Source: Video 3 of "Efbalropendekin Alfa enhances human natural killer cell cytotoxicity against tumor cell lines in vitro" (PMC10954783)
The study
The authors test in vitro how XmAb24306 (efbalropendekin alfa), a half-life extended IL-15/IL-15 receptor alpha-Fc fusion, affects primary human natural killer (NK) cells from healthy donors cultured with tumor cell lines.

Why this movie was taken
It is the drug-treated condition of a 3D co-culture test; companion movies show a spheroid alone and a spheroid with untreated NK cells. An HCT116 human colorectal cancer spheroid (CellTrace Far Red, magenta) was grown for 3 days from 5,000 cells; then 100,000 NK cells (CFSE, green), treated overnight with 10 µg/ml XmAb24306, were added. Spinning disk confocal, 10× objective, Z-stacks (10 µm steps, 140 µm total) projected into one image, every 4 h for about 120 h, single panel. The file has 34 frames; the exact time of the first frame and the scale are not given.

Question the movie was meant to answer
How do the treated NK cells and the spheroid behave over time, and do the spheroid's size, border and magenta signal change or stay the same?

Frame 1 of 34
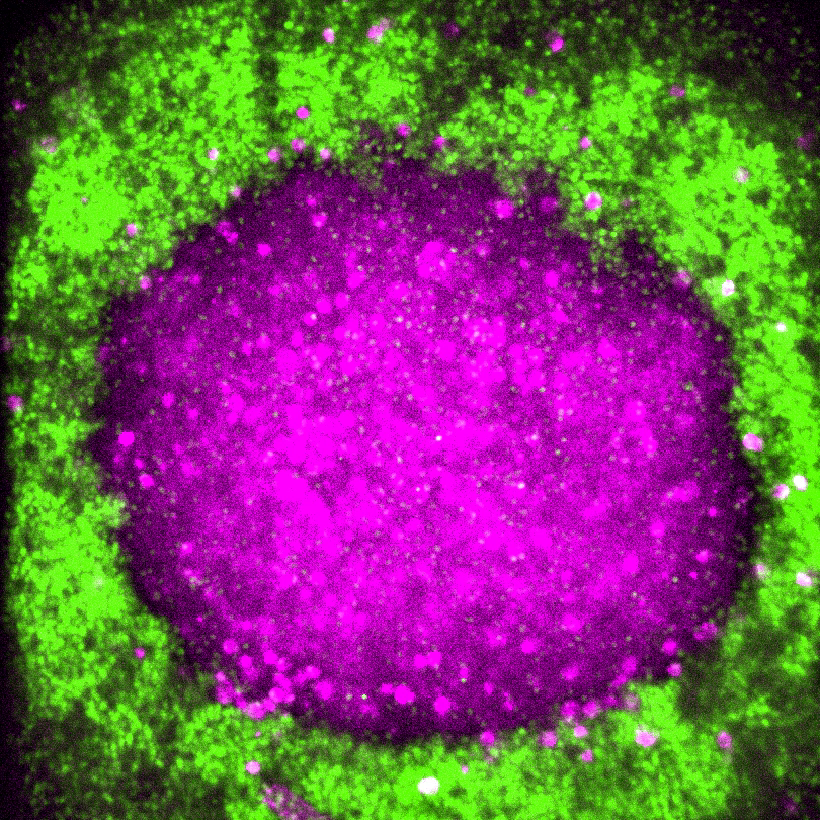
An HCT116 tumor spheroid sits among human NK cells primed overnight with an IL-15 agonist. From other work, IL-15 signals through the IL-2/15 receptor β and γ chains to JAK-STAT5, supporting NK survival and division and raising granzyme and perforin stores. NK cells must touch a target to deliver these granules, so in a compact spheroid they should meet the outer cells first and then kill inward or infiltrate. The experiment asks whether primed NK cells can break down this solid mass. Both dyes dilute with division and can leak from dying cells, so dimming alone will not prove killing.

At this point the spheroid is still one cohesive mass with a mostly continuous border. CellTrace Far Red is strongest centrally and weaker at the rim, probably because the mass is thicker in the middle and outer cells have divided more; scattered bright cells may have divided least. CFSE-labelled NK cells crowd around it and press into shallow notches along one shoulder, an early sign of contact. Only sparse, faint NK cells overlie the tumor, and the projection cannot show whether they are inside. A few loose tumor cells lie among the NK cells, some with both signals, perhaps from NK attachment or simple overlap.

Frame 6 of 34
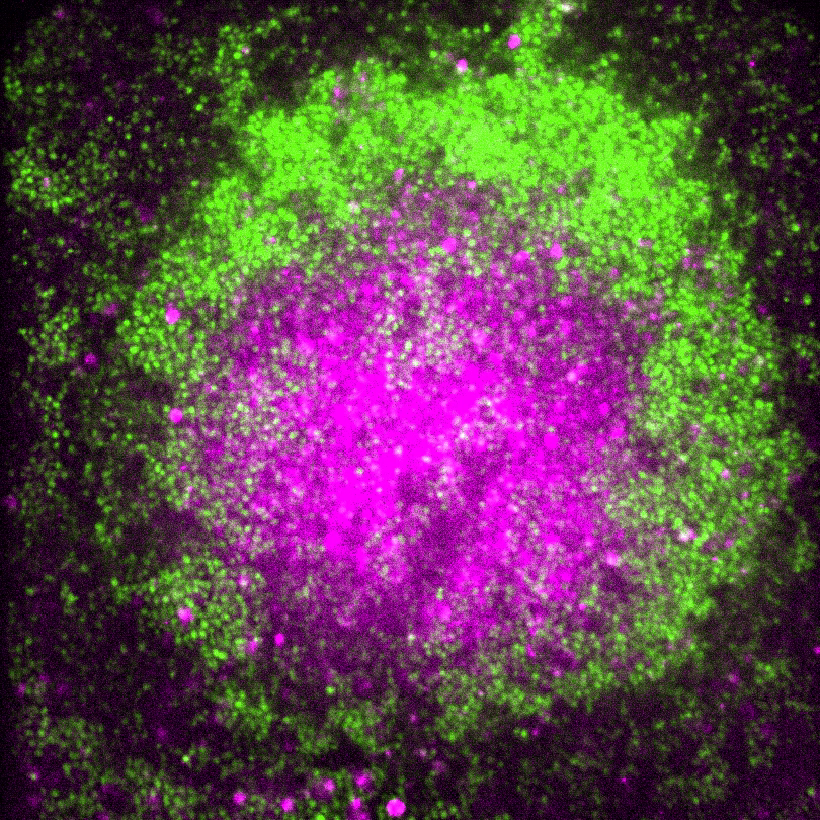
The primed NK cells have gone from surrounding the tumor to mixing with it, and over about 20 h the spheroid has lost its compact edge. The border was still sharp 4 h in, and the notches I called early contact had largely smoothed over, so they were probably not the start of erosion. The break came by about 8 h: the border blurred while NK cells left one side almost bare and massed on the opposite flank, and the untreated NK cells in the companion movie never gather this way. NK cells then spread back over the bared side and now speckle most of the tumor, leaving a smaller, patchy Far Red core inside a closer NK collar. T cells that engage a target draw in others with CCL3 and CCL4 (PMC7669268); NK-derived chemokines may likewise have gathered these cells and thinned the outlying field, though settling is possible.

This fits contact killing by perforin and granzyme that loosens the outer layers. The shrinking Far Red area cannot prove it, because it falls by about a third over the same time in the spheroid grown alone, probably as dividing rim cells dilute their dye. The core's brightness dips until 16 h and recovers by 20 h, so its cells have not yet lost their dye. The movie has no death marker, and the projection cannot separate infiltration from coverage.

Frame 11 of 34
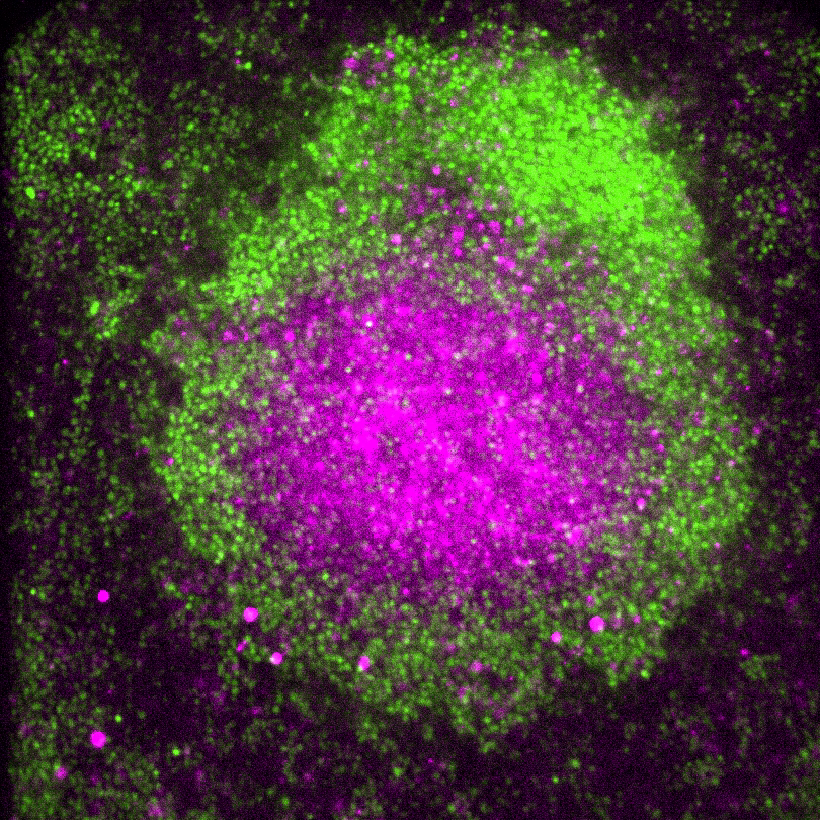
The primed NK cells have moved from rapid breakup of the tumor's border to a slower siege. Over these 20 h, they close the collar around the whole remnant, including the side where it was thin, while their densest mass shifts along the same flank without dispersing. The patchy Far Red area draws in to a rounder core by about frame 8, then keeps shrinking by nearly a fifth over the next 12 h as its signal grows slightly dimmer and more grainy.

Continued contact killing at the rim, with dead cells losing dye, would fit, but the spheroid grown alone loses a similar share of its Far Red area in this period, so dye dilution by tumor division could account for much of the shrinkage. The NK patches over the core have given way to finer, scattered speckles, so NK cells are not steadily filling the center; tight tumor packing may be limiting their entry. CFSE has also faded in much of the collar, but it fades almost as much in the untreated NK companion, so bleaching, dye turnover or baseline division could explain it and it is no evidence of IL-15-driven division. NK cells are more numerous again on one outlying side, so the earlier thinning was not a lasting loss.

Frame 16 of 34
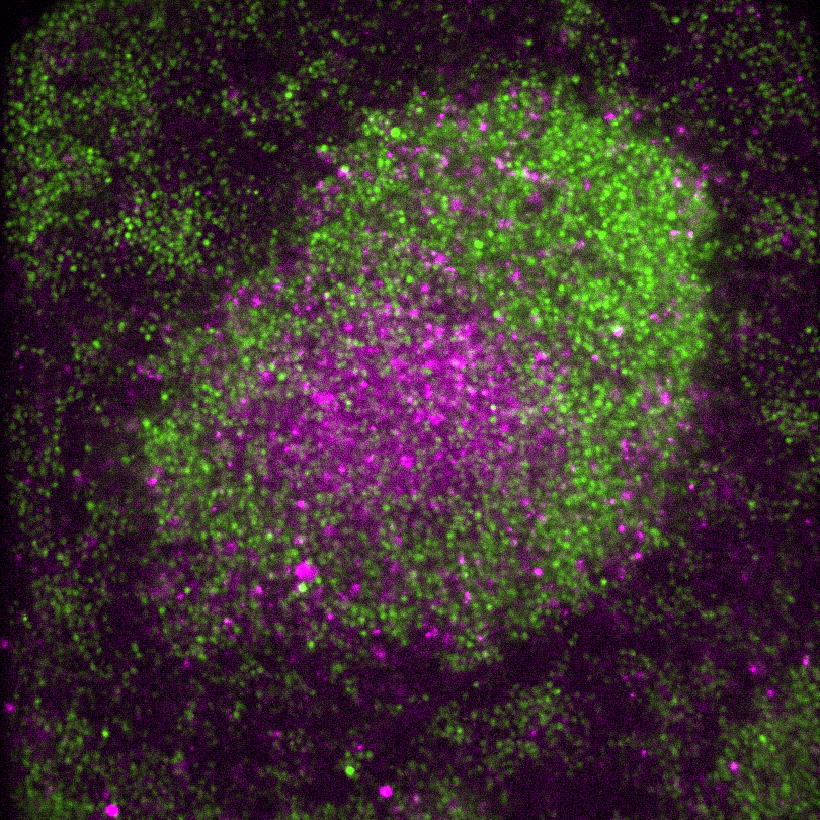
The NK cells and tumor remnant are becoming one mixed aggregate as the distinct tumor core breaks down. For about the first 8 h the core keeps its Far Red brightness while its area shrinks by about a quarter; its signal then falls by about a fifth at the next time point and keeps fading, until only a small, weak patch with no clear border remains. Scattered tumor cells or fragments stay bright, and both companion spheroids, alone and with untreated NK cells, hold a bright core over the same hours, so bleaching is unlikely. Tumor cell division could contribute, but this abrupt loss fits death and dye leakage better, probably from accumulated granule-mediated killing.

The NK cells' dense cluster on one flank loosens about when the core begins to fail, and CFSE-labelled cells now speckle the core more densely and evenly, even as CFSE fades overall. Loss of tumor packing may finally be letting them in, though overlying cells would look similar. Far Red spots lie throughout the NK collar and along its outer edge, perhaps as displaced tumor cells, debris or dye carried by NK cells. The aggregate itself shrinks only modestly, so its outline now reflects NK cells more than tumor.

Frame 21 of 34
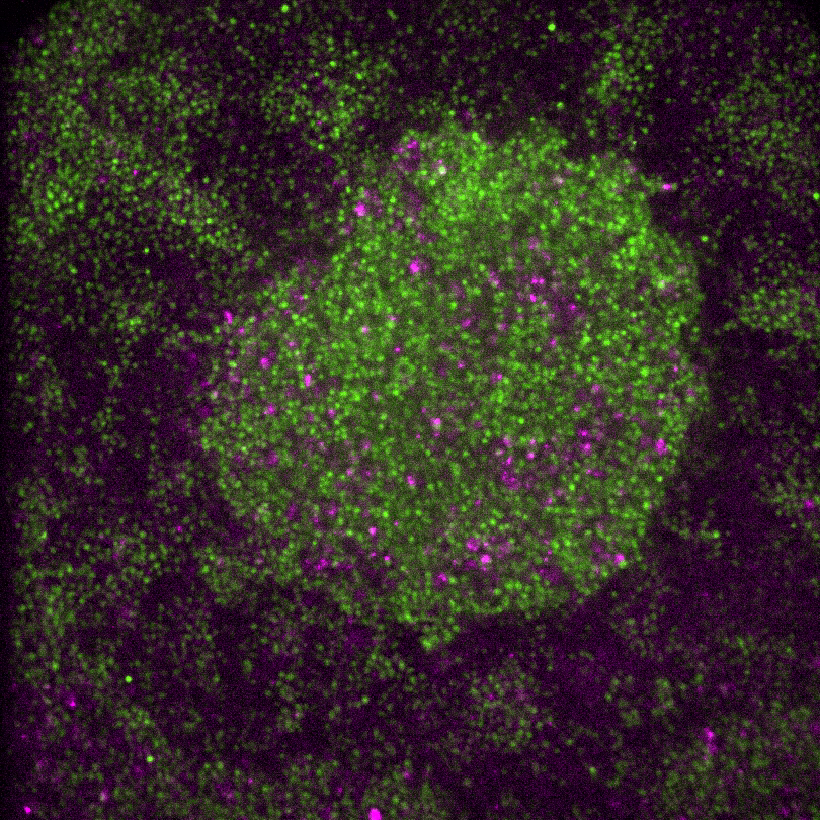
The tumor core has now gone as a distinct structure, and the primed NK cells have drawn together into one compact, NK-dominated aggregate. The last Far Red patch breaks up over about 8-12 h into separate spots, which lie mainly toward the aggregate's margins before thinning further. CFSE-labelled cells meanwhile occupy the former center, and their dense flank evens out. This fits loss of the last packed tumor cells and NK entry into the space, though overlying NK cells could partly mask any remaining dye, and surviving tumor cells that diluted theirs would be invisible.

The aggregate is briefly lobed and ragged midway, then rounds up, shrinks and regains a sharp border over the last 8 h. That border does not mean the tumor has recovered, since NK cells now form most of it. Activated NK cells can adhere to one another through LFA-1 and ICAM-1, so their own cohesion probably holds the mass together. The remaining Far Red spots could be surviving tumor cells, corpses or debris.

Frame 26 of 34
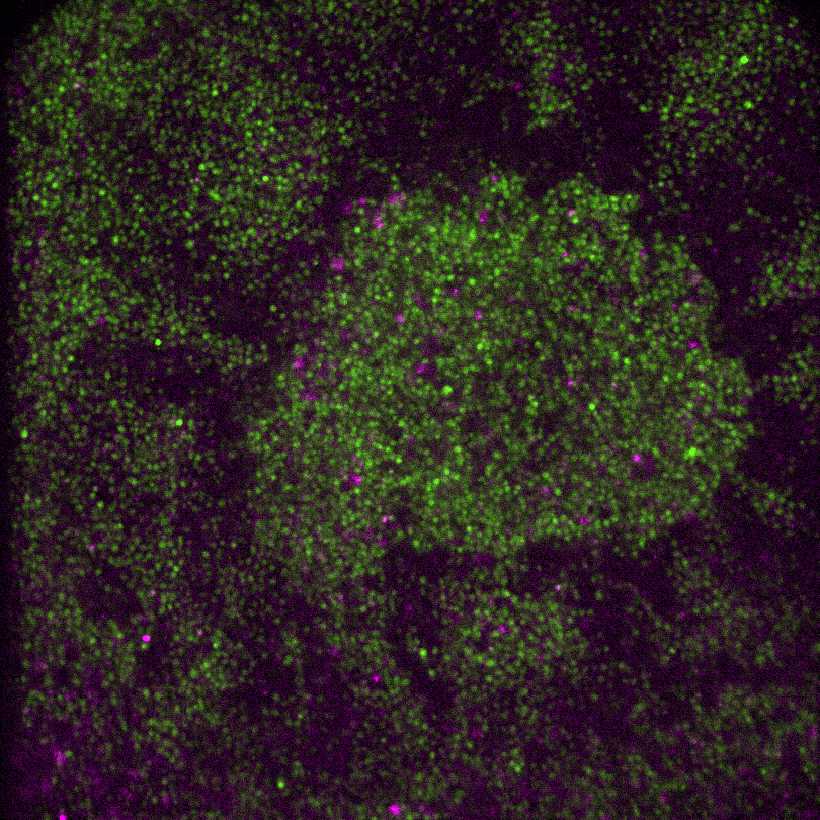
The NK cells have largely finished with the visible tumor and now seem to be loosening from their own aggregate. Over these 20 h, Far Red spots in the aggregate fall to about a quarter of their number, on both flanks at much the same pace, with small clusters lingering at the margins. No packed tumor patch reforms. This fits continued killing and corpse breakdown, although unlabelled survivors and dye dilution remain possible. Individual spots cannot be followed across 4 h gaps.

The aggregate first flattens and widens, then draws in modestly; its margin becomes scalloped and one flank thins, so the compaction I described last time was not a stable end state. CFSE evens out and dims across it, and NK cells become denser outside, especially beside that thinning flank. With fewer targets to hold them, NK cells may be dispersing, but IL-15-driven division or settling could also add outlying cells, and division would dim CFSE as well.

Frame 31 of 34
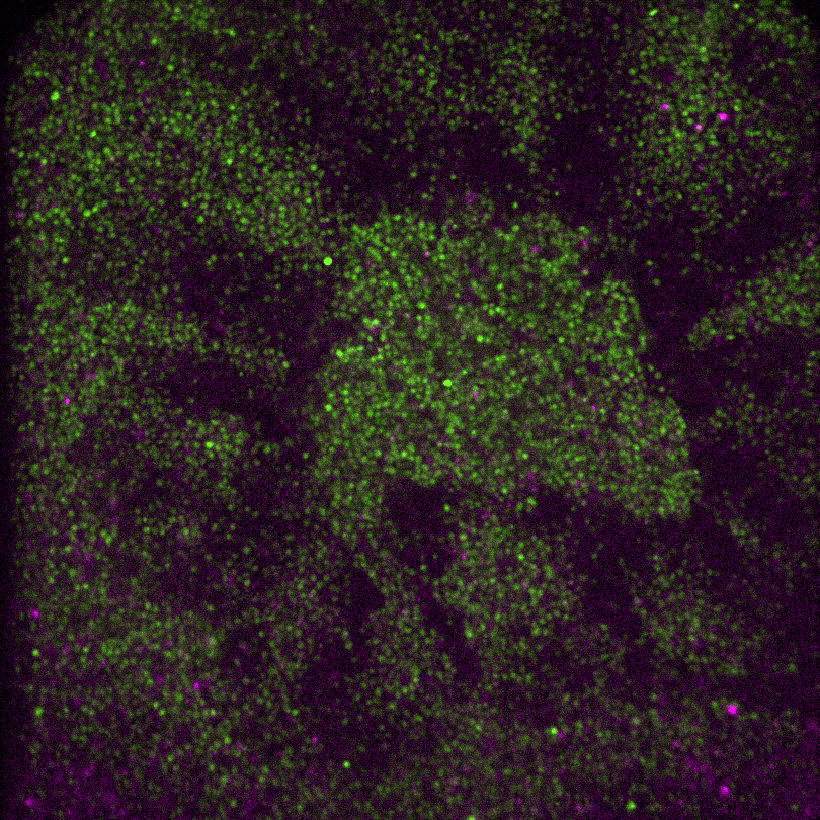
The NK aggregate is contracting rather than simply falling apart, with almost no labelled tumor left inside it. Its footprint is steady for the first 4 h, then shrinks by roughly a third, mostly over the next 12 h, and slows by the end. The side facing the lower NK patches draws in first, then the flanks, leaving a tapering leg that trails toward those patches. This tempers my dispersal reading: the thinning flank pulled inward, although some cells may also have left.

NK-NK adhesion and cell motility probably drive the contraction. CFSE does not brighten clearly as the area falls, so cells may be stacking in depth, leaving or dying; the projection cannot tell these apart. Outside, NK cells gather into denser patches and streams separated by emptier lanes, suggesting that clustering no longer needs a visible tumor core. Far Red spots dwindle to a few faint ones in the aggregate, and no tumor patch regrows, though dye-diluted survivors remain possible.

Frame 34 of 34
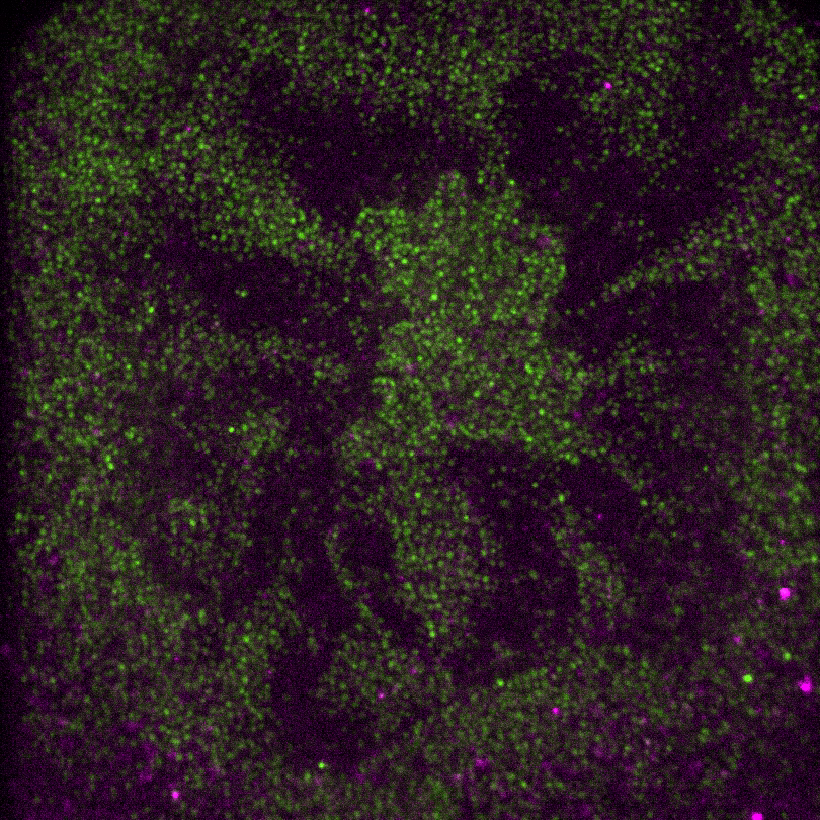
The NK aggregate resumes contracting, so the slowing I noted last time was only a pause. Over the final 12 h its footprint falls by nearly half, mostly in the first 8 h, with little further loss at the last step. One lower flank pulls out into a thin arm and then breaks into scattered cells, while a neighbouring NK patch, separate until the last step, joins through a bridge. NK cells also grow denser in the outlying field beyond the thinning flank. Adhesion and motility are therefore probably redistributing cells between clusters, with some leaving, though stacking in depth or death could contribute; CFSE does not clearly brighten as the area shrinks.

Only faint Far Red traces remain in the aggregate. The brighter spots lie isolated in the outer field and change places between time points, as loose corpses or debris might. No tumor mass regrows, consistent with lasting destruction by primed NK cells, but dye-diluted survivors remain possible. In the companion movie, a spheroid with untreated NK cells still holds a smaller, bright core at the end, which supports crediting the IL-15 agonist, though each condition is a single example here.

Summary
IL-15-primed NK cells probably destroy this tumor by contact: they attach, release perforin and granzyme, and loosen the packed cells. Times count from the first frame at 4 h per frame; its age in culture is unknown. At 0 h the HCT116 spheroid is cohesive, with NK cells crowded around it. By about 8 h its border blurs as NK cells mass on one flank, and by 20 h NK cells speckle most of a smaller, patchy core. From about 28 to 48 h the core stays bright inside a closed NK collar but loses about 40% of its area. Its Far Red signal then drops abruptly near 52 h, and the last patch breaks into spots between 60 and 72 h. By 80 h NK cells form one compact aggregate across the former tumor site. Far Red spots dwindle through 120 h. From about 92 h the aggregate draws in, faster after 104 h, and ends at 132 h with about a quarter of its 80-92 h area, linked to neighboring NK patches. NK adhesion and motility probably drive this late remodeling.

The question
The movie clearly answers how the labelled spheroid changes, but only partly explains why. The NK cells surround the tumor (frame 1), mix with its outer region (frame 6), close a collar around a much smaller core (frame 11) and occupy its site (frame 21). The tumor loses its sharp border by frame 3, its packed core between frames 14 and 19, and nearly all Far Red by frame 34, without visible regrowth. The sharp border at frame 21 belongs to the NK aggregate. The companion movies show which changes matter: a spheroid alone also loses about half its Far Red area by about 44 h, then levels off, so early shrinkage does not prove killing. With untreated NK cells the tumor shrinks slowly but keeps a bright core to the end, and the NK cells stay scattered in patches without a closed collar. The collapse of the core after frame 13 is what sets the treated condition apart, which supports a role for XmAb24306, in one example of each. Death is still inferred, since dye dilution, leakage or overlying NK cells could reduce the signal; bleaching alone cannot explain it if the wells were imaged alike.

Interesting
1. The core shrinks but stays bright, then fails abruptly (frames 8-14). NK cells may need to accumulate damage or loosen tumor packing before entering. I am confident of the timing, but not of the cause. A caspase reporter with optical sectioning and an E-cadherin label would show whether death or loosening comes first.

2. The NK cells mass on one flank for about two days (frames 3-14), and this cluster loosens as the core fails. Untreated NK cells do not do this. Chemokine recruitment could sustain it, as in T cells that swarm to engaged targets through CCL3, CCL4 and CCR5 (PMC7669268), or NK-NK adhesion could, although uneven settling might have started it. The asymmetry is clear, but its cause is a guess. Replicate wells, CCR5 or CXCR3 blockade, and gentle redistribution of NK cells would test it.

3. The NK cells stay aggregated after visible tumor is lost, then contract and link to patches and streams (frames 21-34). Adhesion may outlast target contact, or unlabelled tumor cells may still anchor them. I am confident of the remodeling, and moderately of NK adhesion. LFA-1 blockade, a stable nuclear tumor label, an NK viability dye and faster imaging would separate these.

